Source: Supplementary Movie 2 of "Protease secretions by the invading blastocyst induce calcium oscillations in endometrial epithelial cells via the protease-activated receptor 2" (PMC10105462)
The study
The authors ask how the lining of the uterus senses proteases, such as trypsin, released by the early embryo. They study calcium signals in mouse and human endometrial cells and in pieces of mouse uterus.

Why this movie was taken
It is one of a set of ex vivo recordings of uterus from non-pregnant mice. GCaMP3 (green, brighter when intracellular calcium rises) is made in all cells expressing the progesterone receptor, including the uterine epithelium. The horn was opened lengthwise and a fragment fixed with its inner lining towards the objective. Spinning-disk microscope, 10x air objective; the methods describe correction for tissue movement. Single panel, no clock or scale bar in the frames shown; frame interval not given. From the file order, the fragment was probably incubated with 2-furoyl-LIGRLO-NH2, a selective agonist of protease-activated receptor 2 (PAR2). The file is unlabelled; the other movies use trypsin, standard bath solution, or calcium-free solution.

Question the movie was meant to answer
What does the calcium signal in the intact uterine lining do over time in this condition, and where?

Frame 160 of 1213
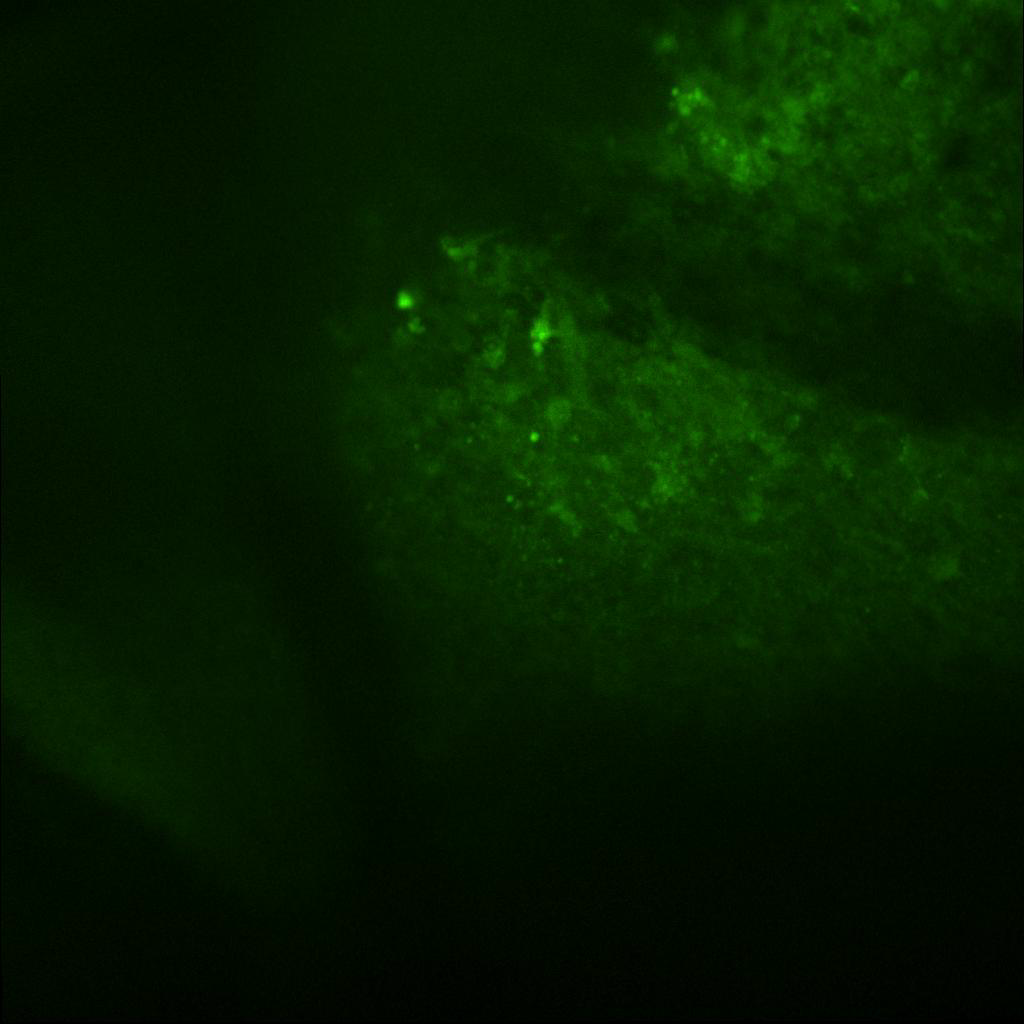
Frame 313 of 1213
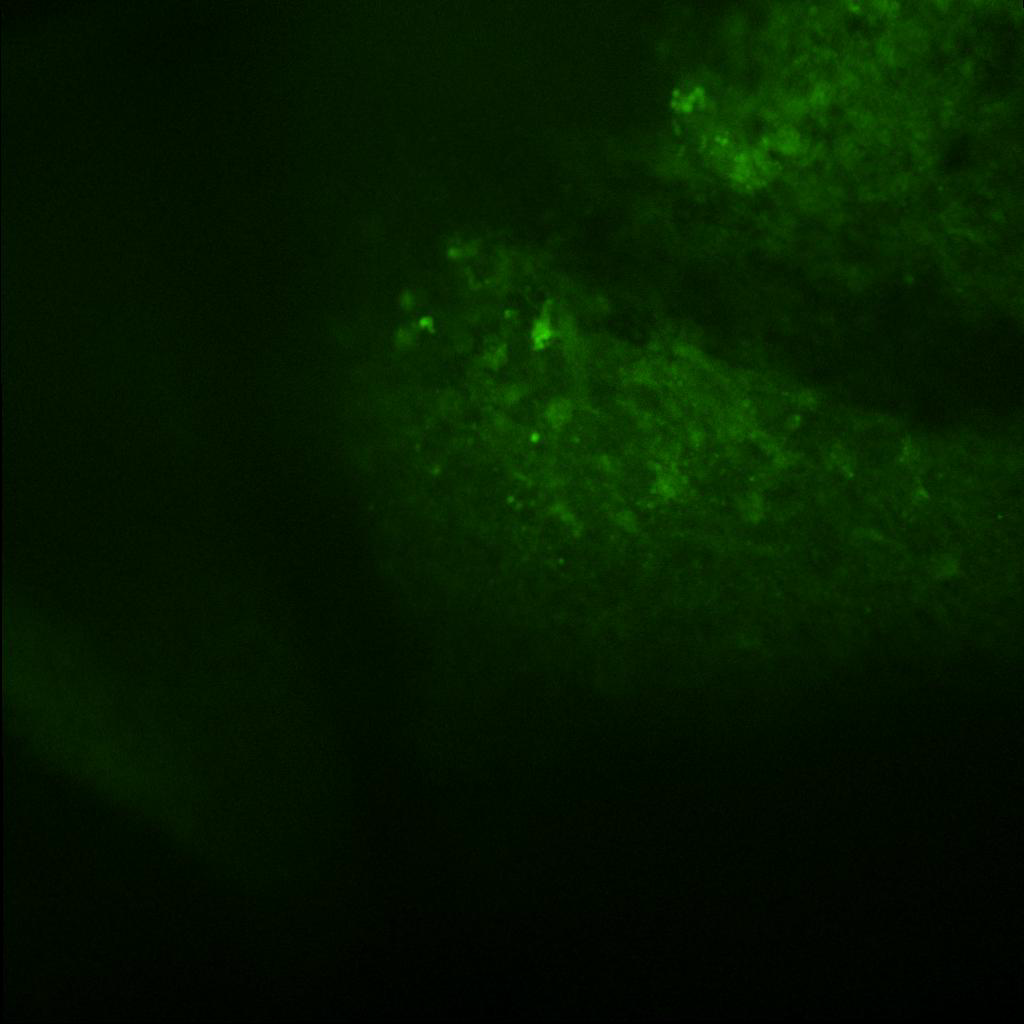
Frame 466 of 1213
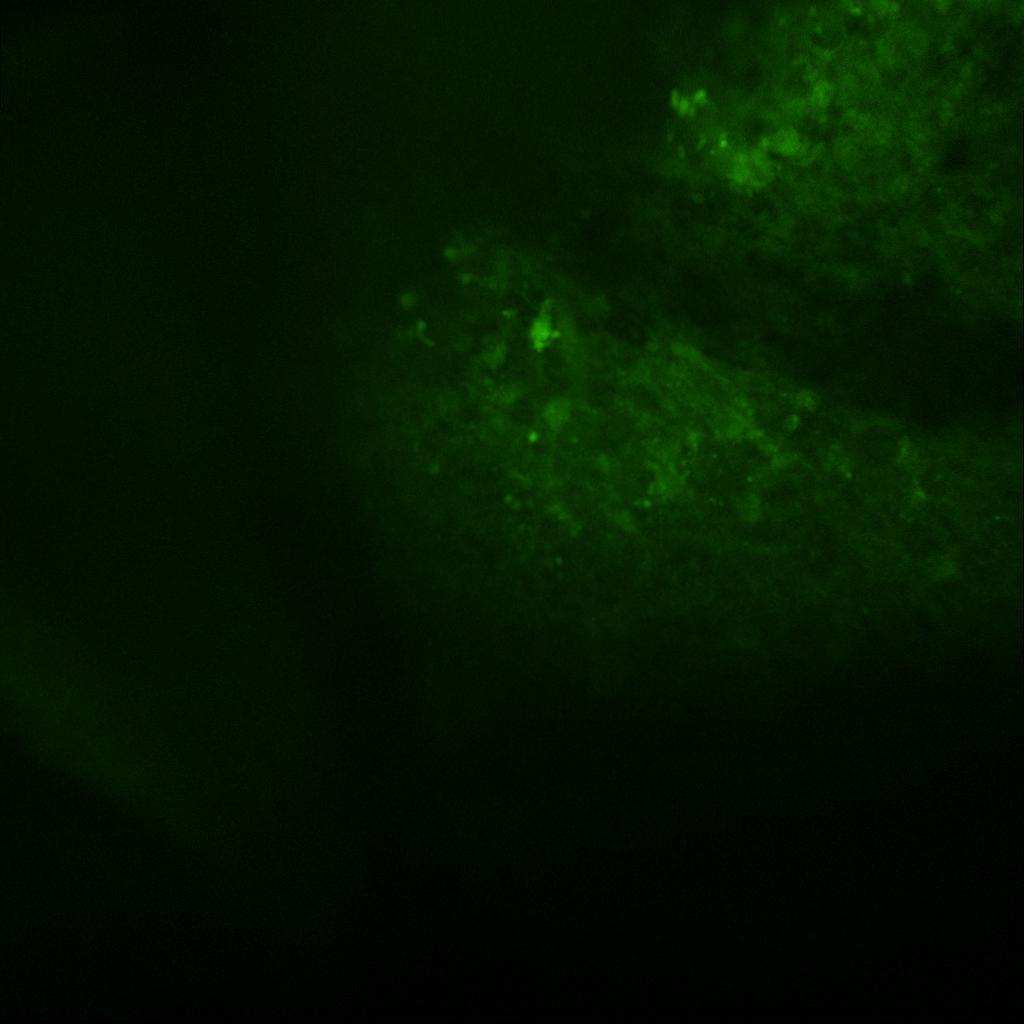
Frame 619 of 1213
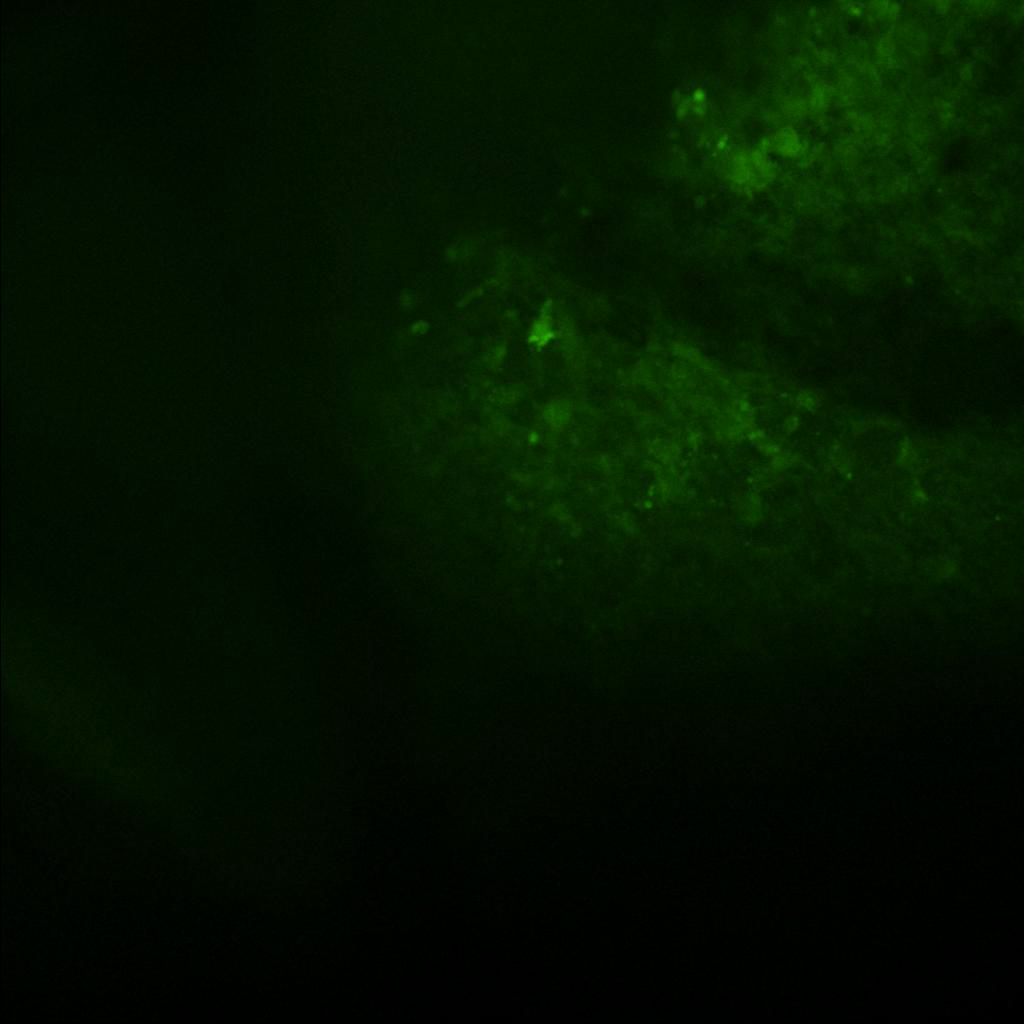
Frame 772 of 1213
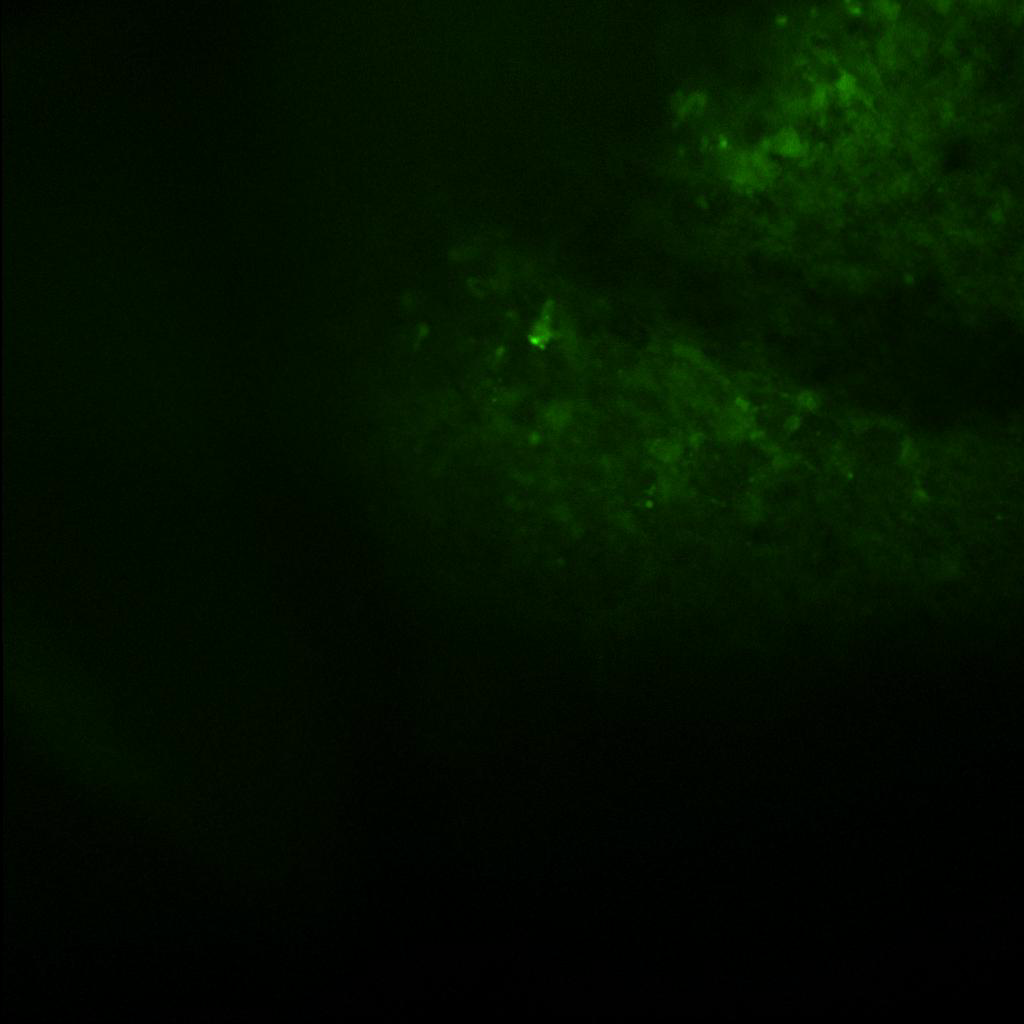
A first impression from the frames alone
The strip fires from the same end every time, as if it had a fixed initiator. The notes record five strip firings (18-24, 230, 520, 794, 1115). Each starts at the end away from the pit and reaches the other end four to six frames later, while cells outside the strip stay near rest. A fixed start and a fixed boundary suggest a local initiator cell and a coupled unit, perhaps related to a gland mouth. In other epithelia, gap junctions or released ATP carry calcium between cells. Which route acts here, and whether the pit is a gland, is a guess. The contact sheets are too sparse to show the spread, so this rests on the frame-by-frame notes.

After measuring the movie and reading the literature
Uterine cell strip flashes from one end
In one piece of mouse uterus, a short curved strip of tissue lit up with calcium five times in 1,213 frames, and all five times the signal started at the same end and ran to the other, while tissue a little to either side stayed dark.

What could not be tested comes first. There is no blocker, membrane marker or gland marker in these movies, and the only figure of this experiment, Supp Fig 6, could not be opened. Cause, cell type and number of cells are therefore inferred.

What is seen is firm but small. One curved strip in one uterine fragment fired five times, and in 5 of 5 the lower end led. The upper, hooked end followed 3.7 to 6.5 frames later. The order bottom, middle, top holds at 25, 50 and 75% of the rise, and an automatic detector found the same firings and direction. Tissue moved less than half a pixel and points 18-22 pixels to the side stayed flat. Five out of five alone has a chance probability of 0.06; the small, measured timing errors are the stronger evidence.

The two ends behave differently. The top gives one short spike. The bottom stays up longer and in 4 of 5 firings gives a smaller second pulse that does not fill the top. This suggests compartments with imperfect coupling, perhaps two or three cells. A single long stromal or perivascular cell with a hot spot at one end remains a serious rival.

A fixed direction is not universal. Of five units in this movie with at least three detected firings, two show it: the strip and the unit just below it (3 of 3). Two round spots with six and nine firings do not. No other movie, 0 of 3, has a long unit with three clean one-way firings, so neither repetition nor dependence on the agonist is shown.

The lower unit also complicates the 'initiator' idea. It runs toward the strip, and the strip followed within 30 frames in 3 of its 4 strong firings (shift p = 0.012, window chosen afterwards). Yet the strip fired at 1114 without it, and its firing at 1033 went unanswered. It may help, but is neither needed nor enough. A source below the focal plane is also open. The gland idea is untested; of two dark spots, the starting end is far from one and nearer the other.

The paper's text and legends count oscillations without describing spread. Repeated starts from one place are known in fly epithelium and adult mouse cochlea. What is left as new is the setting: one strip in one uterus fragment. Next: full-rate raw movies, a membrane and cell-type marker, then a gap-junction blocker and apyrase.

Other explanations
1. One long stromal, perivascular or muscle-like cell with an intracellular wave from a fixed hot spot: about 30%. For: thin, bent shape; arcs and star shapes elsewhere; reporter made in all PR-expressing tissue. Against: different waveforms along its length, follow-up pulses confined to the lower part. Supp Fig 5 legend says cultured stromal cells do not oscillate to trypsin, weak evidence for tissue.
2. Start outside the focal plane, or relay from the neighbouring unit: about 15%. For: 3 of 4 neighbour firings followed, and they travel toward the strip. Against: 1114 without it, 1033 without response, delays of roughly 9-23 frames that vary.
3. Independent oscillators with similar periods: about 3%. Lag stays 3.7-6.5 frames while intervals range 209-322.
4. Motion, focus, bleaching or display artefact: about 2%. Movement at most 0.4 px, distant flanks flat; order independent of threshold.
5. Gland mouth organises it: untested; no marker, two candidate dark spots.

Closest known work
Nearest opened: PMC5317010, fly wing disc epithelium, where repeated GCaMP waves restart in the sub-region where the last began. Same: recurrent local origin. Differs: broad tissue domains in a fly.
PMC6312409 (opened): adult mouse cochlea ex vivo; slow periodic gap-junction waves 'initiated repetitively, often from the same site'. Same: mammalian tissue, repeated site. Differs: organ, and the route was tested there.
PMC8381647 (opened): trypsin oscillations in human uterine epithelial cells, one region per cell; passages returned did not describe spread.
PMC10105462 (source, opened): oscillations, not spread.
Abstract or opening only: PMC11820133 (islet leader cells), PMC13134432 (myometrial pacemaking).
Left as new: the setting, 1 strip in 1 mouse uterine fragment. The search covered open papers by title and abstract only.

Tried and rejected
My first draft dismissed the neighbouring unit as a driver; a check shows it is followed by the strip in 3 of 4 strong firings, so it is now kept as a possible helper. Neighbour direction: lower right leads in 3 of 3 detected firings (202, 766, 1033) at all thresholds at the ends; in 202 the middle is out of order at 75%, the weak 520 rise is unmeasurable at the ends, and the first is cut by the movie start. Events 943 and 868 are separate objects overlapping or touching the strip. Motion rejected. Detector bias unlikely: other recurrent spots, 6 and 9 firings, give mixed signs. Frame-edge detections excluded. A check returned nothing and was redone. Speed not calculated: frame interval and pixel size not given.

